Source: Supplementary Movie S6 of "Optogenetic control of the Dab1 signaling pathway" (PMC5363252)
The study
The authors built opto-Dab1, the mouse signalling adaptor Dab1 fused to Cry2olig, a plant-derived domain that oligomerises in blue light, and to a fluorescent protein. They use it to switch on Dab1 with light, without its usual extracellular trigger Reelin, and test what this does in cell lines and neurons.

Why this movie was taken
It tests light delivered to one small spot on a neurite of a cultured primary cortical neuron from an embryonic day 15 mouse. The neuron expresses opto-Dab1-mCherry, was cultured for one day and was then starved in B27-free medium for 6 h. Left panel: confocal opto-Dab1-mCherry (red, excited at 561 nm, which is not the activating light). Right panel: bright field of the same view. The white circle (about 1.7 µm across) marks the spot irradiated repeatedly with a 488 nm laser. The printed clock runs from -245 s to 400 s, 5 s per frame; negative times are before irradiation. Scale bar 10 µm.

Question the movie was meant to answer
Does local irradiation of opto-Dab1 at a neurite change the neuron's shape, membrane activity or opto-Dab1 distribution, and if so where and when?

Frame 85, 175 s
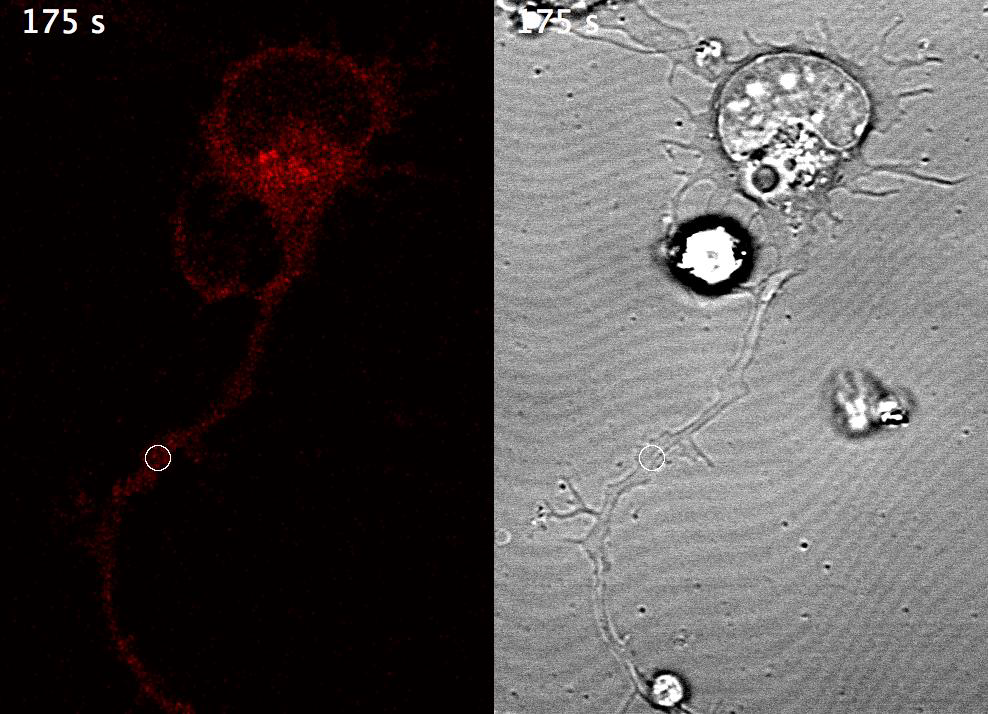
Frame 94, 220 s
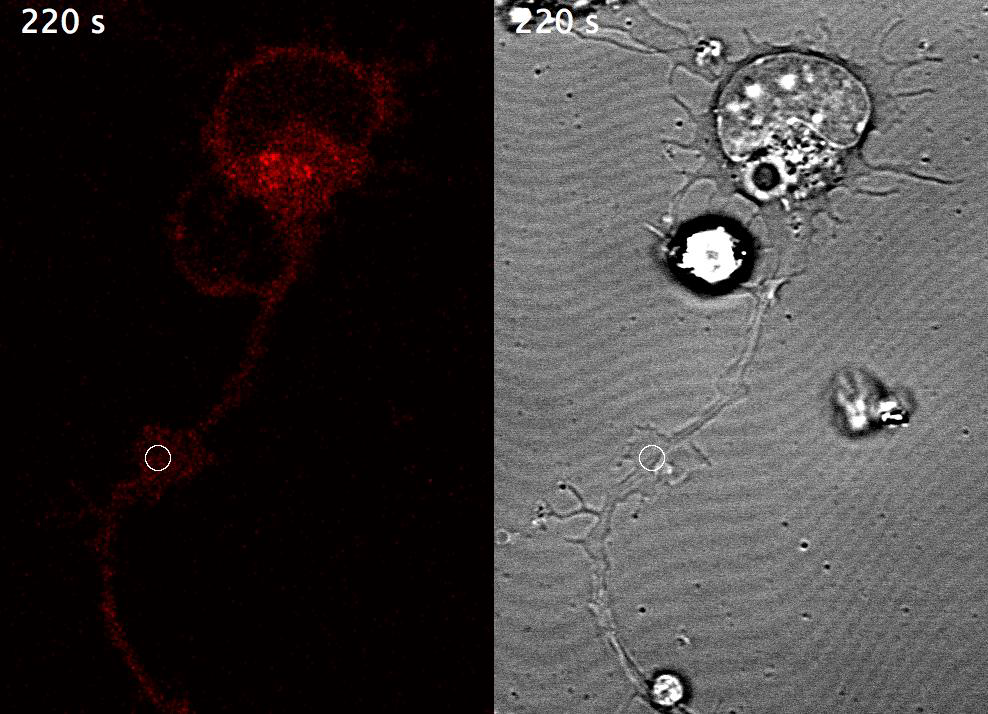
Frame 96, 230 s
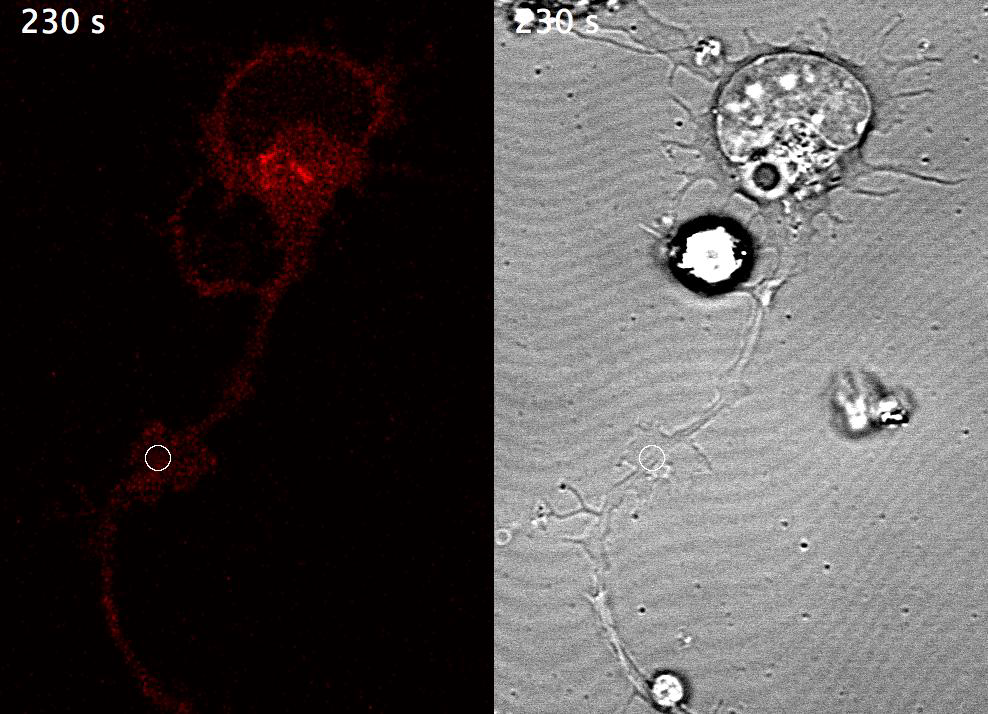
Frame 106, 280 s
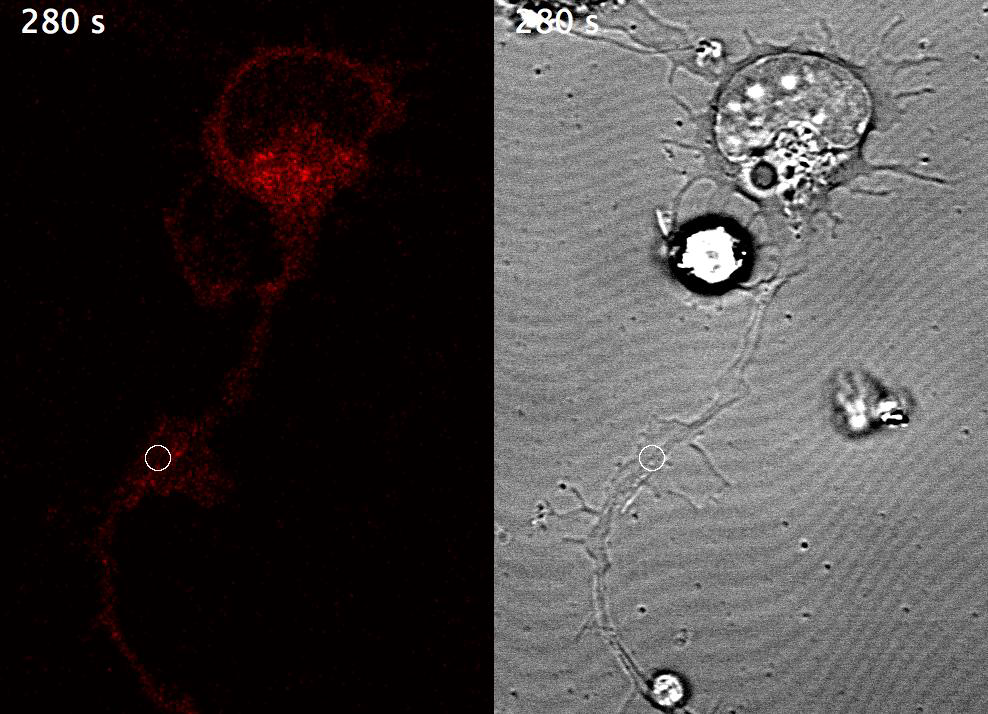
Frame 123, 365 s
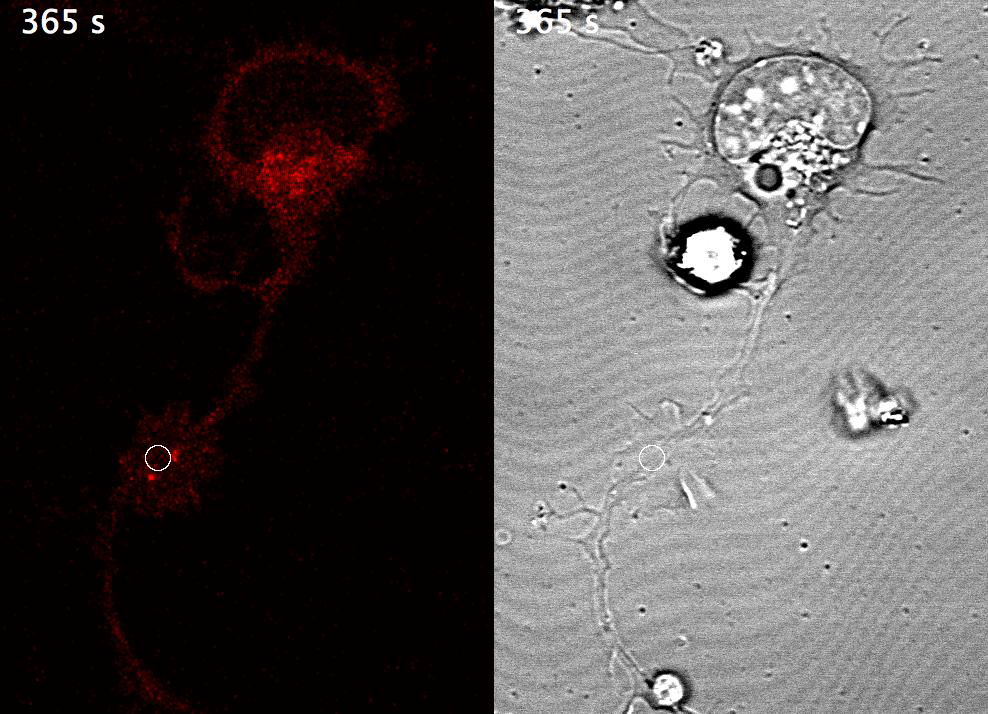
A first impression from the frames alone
A protrusive zone seems to travel away from the soma along the unlit shaft, like an axonal actin wave. Seen: the shaft flares at 220-230 s. The activity lies lower at 250 s, becomes a side filopodium at 265-270 s, and stands farther along at 280-305 s. By eye it moves about 4-5 µm in about 75 s. The notes treat these as separate transient events. Known: growth-cone-like actin waves move toward neurite tips at a few µm per minute. Inference: this may be one travelling wave, either spontaneous or launched or boosted by the lit segment, rather than stationary filopodia. The same stretch thickened at about -100 to -60 s, so waves may recur without light. A wave would carry a local Dab1 signal well beyond the spot.

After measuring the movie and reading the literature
Membrane bulge travels inward, then turns back outward
In the one neuron filmed, a small protein-rich, protruding bulge crawled about 7 micrometres inward along an unlit stretch of a nerve-cell branch toward the lit spot and cell body, stopped about 14 micrometres short of the light, and crawled back out, so it was a moving wave but was not sent out from the lit spot.

This is one event in one neuron, and why it happened cannot be tested here: there is no actin or volume marker and no second neurite, dark-only or 5F neurite movie.

The first reader saw activity on the unlit shaft move away from the soma between 220 and 305 s and suggested a travelling actin wave, perhaps launched by the lit segment. I straightened the neurite and made kymographs of bright-field texture and opto-Dab1-mCherry over all 130 frames.

The outward movement is real. A filopodium-bearing protrusion slides from 13.7 µm beyond the spot at 245 s to 22.4 µm at 365 s, with an opto-Dab1-rich packet moving outward at 2.5 µm/min. But it is only the second half. The packet first came the other way, from about 22 µm soon after light onset to 14.4 µm at 240 s, at 3.4 µm/min on its fast leg. Bright field gives nearly the same inward path. The 220-230 s flare is the turning point. No track joins packet and spot, so the spot did not send it out.

The red path exceeds shuffles, a control stretch and pre-light windows (0.36-0.46 against 0.09-0.11), and the packet outshines the shaft behind it in 20 of 20 inbound frames. Bright field agrees in two of three bands; the left-hand band alone does not beat pre-light motion.

Speed and form fit growth-cone-like waves (2-3 µm/min). Inward waves born at growth cones, and waves started by optogenetic PI3K mid-neurite, are known; inward waves also appear in cortical neurons with somatic ARP2/3 inhibited. Actin is inferred, and the red excess may be swelling. A side process lying on the shaft remains possible (about 8%).

The role of light is open. The distal excess appears near light onset. The turn follows the lit lamella's flare (from about 175 s) while the shaft between them loses opto-Dab1, to 0.65 by 400 s against 0.93 in the soma. In the dark, a lamella near the soma advanced and partly withdrew, but the distal shaft shows no event above background in 245 s; the earlier thickening is whole-shaft and simultaneous. With one event, neither timing nor absence decides.

The source paper reports only the local protrusion; Fig. 6b marks only the spot and the supplement adds nothing. I call this a new case of a known kind. What may be new is an inward wave reversing mid-shaft before a Dab1-activated segment; I found no printed match, and put the light-caused version at about 12%.

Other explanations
(a) Wave sent outward from the lit spot: about 3%. Against: no sloping track between the spot and 14 µm, and the packet arrives from the other side.
(b) Separate stationary protrusions: about 4%. Against: continuous path in red and bright field, above shuffles and pre-light windows.
(c) A distal side process lying along the shaft, extending inward and then peeling off and sliding back: about 8%. For: the filopodium flips direction at 265-270 s and the lower fork opens at 360-380 s; with heavier time smoothing the shaft behind the packet is 1.14-1.22x at 220-245 s. Against: a local peak, brighter than 3 µm behind in 20 of 20 frames.
(d) Light influenced its start or its turn (compatible with the best explanation): about 40%. For: distal excess first evident at about 0-20 s; lit lamella flares from about 175 s, turn at about 240 s; shaft at 6-13 µm falls to 0.93 at 200 s, 0.82 at 240 s, 0.65 at 400 s (pre-light s.d. 0.05), soma 0.93. Against: one event, so timing may be chance; the distal lamella was already changing before light (bottom region 1.09 at -150 s, 0.91 at -50 s), and the shaft between spot and packet shows no moving signal.
(e) Drift, focus, bleaching: excluded as source of the slope.

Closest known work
PMC3737352 (opened) is nearest: mouse hippocampal neurons; growth-cone-like waves travel outward or inward, the inward ones emerging from growth cones; PI3K activated mid-neurite gives protrusions that then move (3 outward, 2 inward). Differs: light-made waves start at the lit site; 6-8 µm/min; no turn-back described in the passages read.
PMC13538037 (opened), cortical neurons: retrograde actin waves from growth cones under somatic ARP2/3 inhibition (14 of 25 against 1 of 19 controls); they dissipate at the inhibited region, not described as turning.
PMC4805541 (opened): waves 2-3 µm/min, nearly exclusively anterograde, widening the shaft.
PMC5741660 (opened): 2.2 µm/min; the growth cone retracts toward an arriving wave, then advances - a possible analogue of in-and-out motion.
PMC5372798 (opened): tip retraction and extension timed to anterograde waves.
PMC12457675 (opened): no passage on reversal found.
Left as new: one inward wave reversing mid-shaft, short of a Dab1-activated segment. Only passages were read, so an unmentioned reversal in these papers is possible.

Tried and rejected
Outward launch from the spot: no track at 0-14 µm. Stationary filopodia: rejected. Dark recurrence on the distal shaft (the first reader's -100 to -60 s thickening): bright-field change is whole-shaft and simultaneous, and the weak red packet does not exceed background (0.108), so I withdraw it as evidence of recurrence. Left-hand bright-field band as inbound proof: fails against pre-light windows. Side process: disfavoured, not excluded. Artefacts: excluded. S5, S7: no suitable shaft. Searches for reversing waves and distant effects of local activation: no direct match in the results listed. First profile script failed at plotting and was redone.

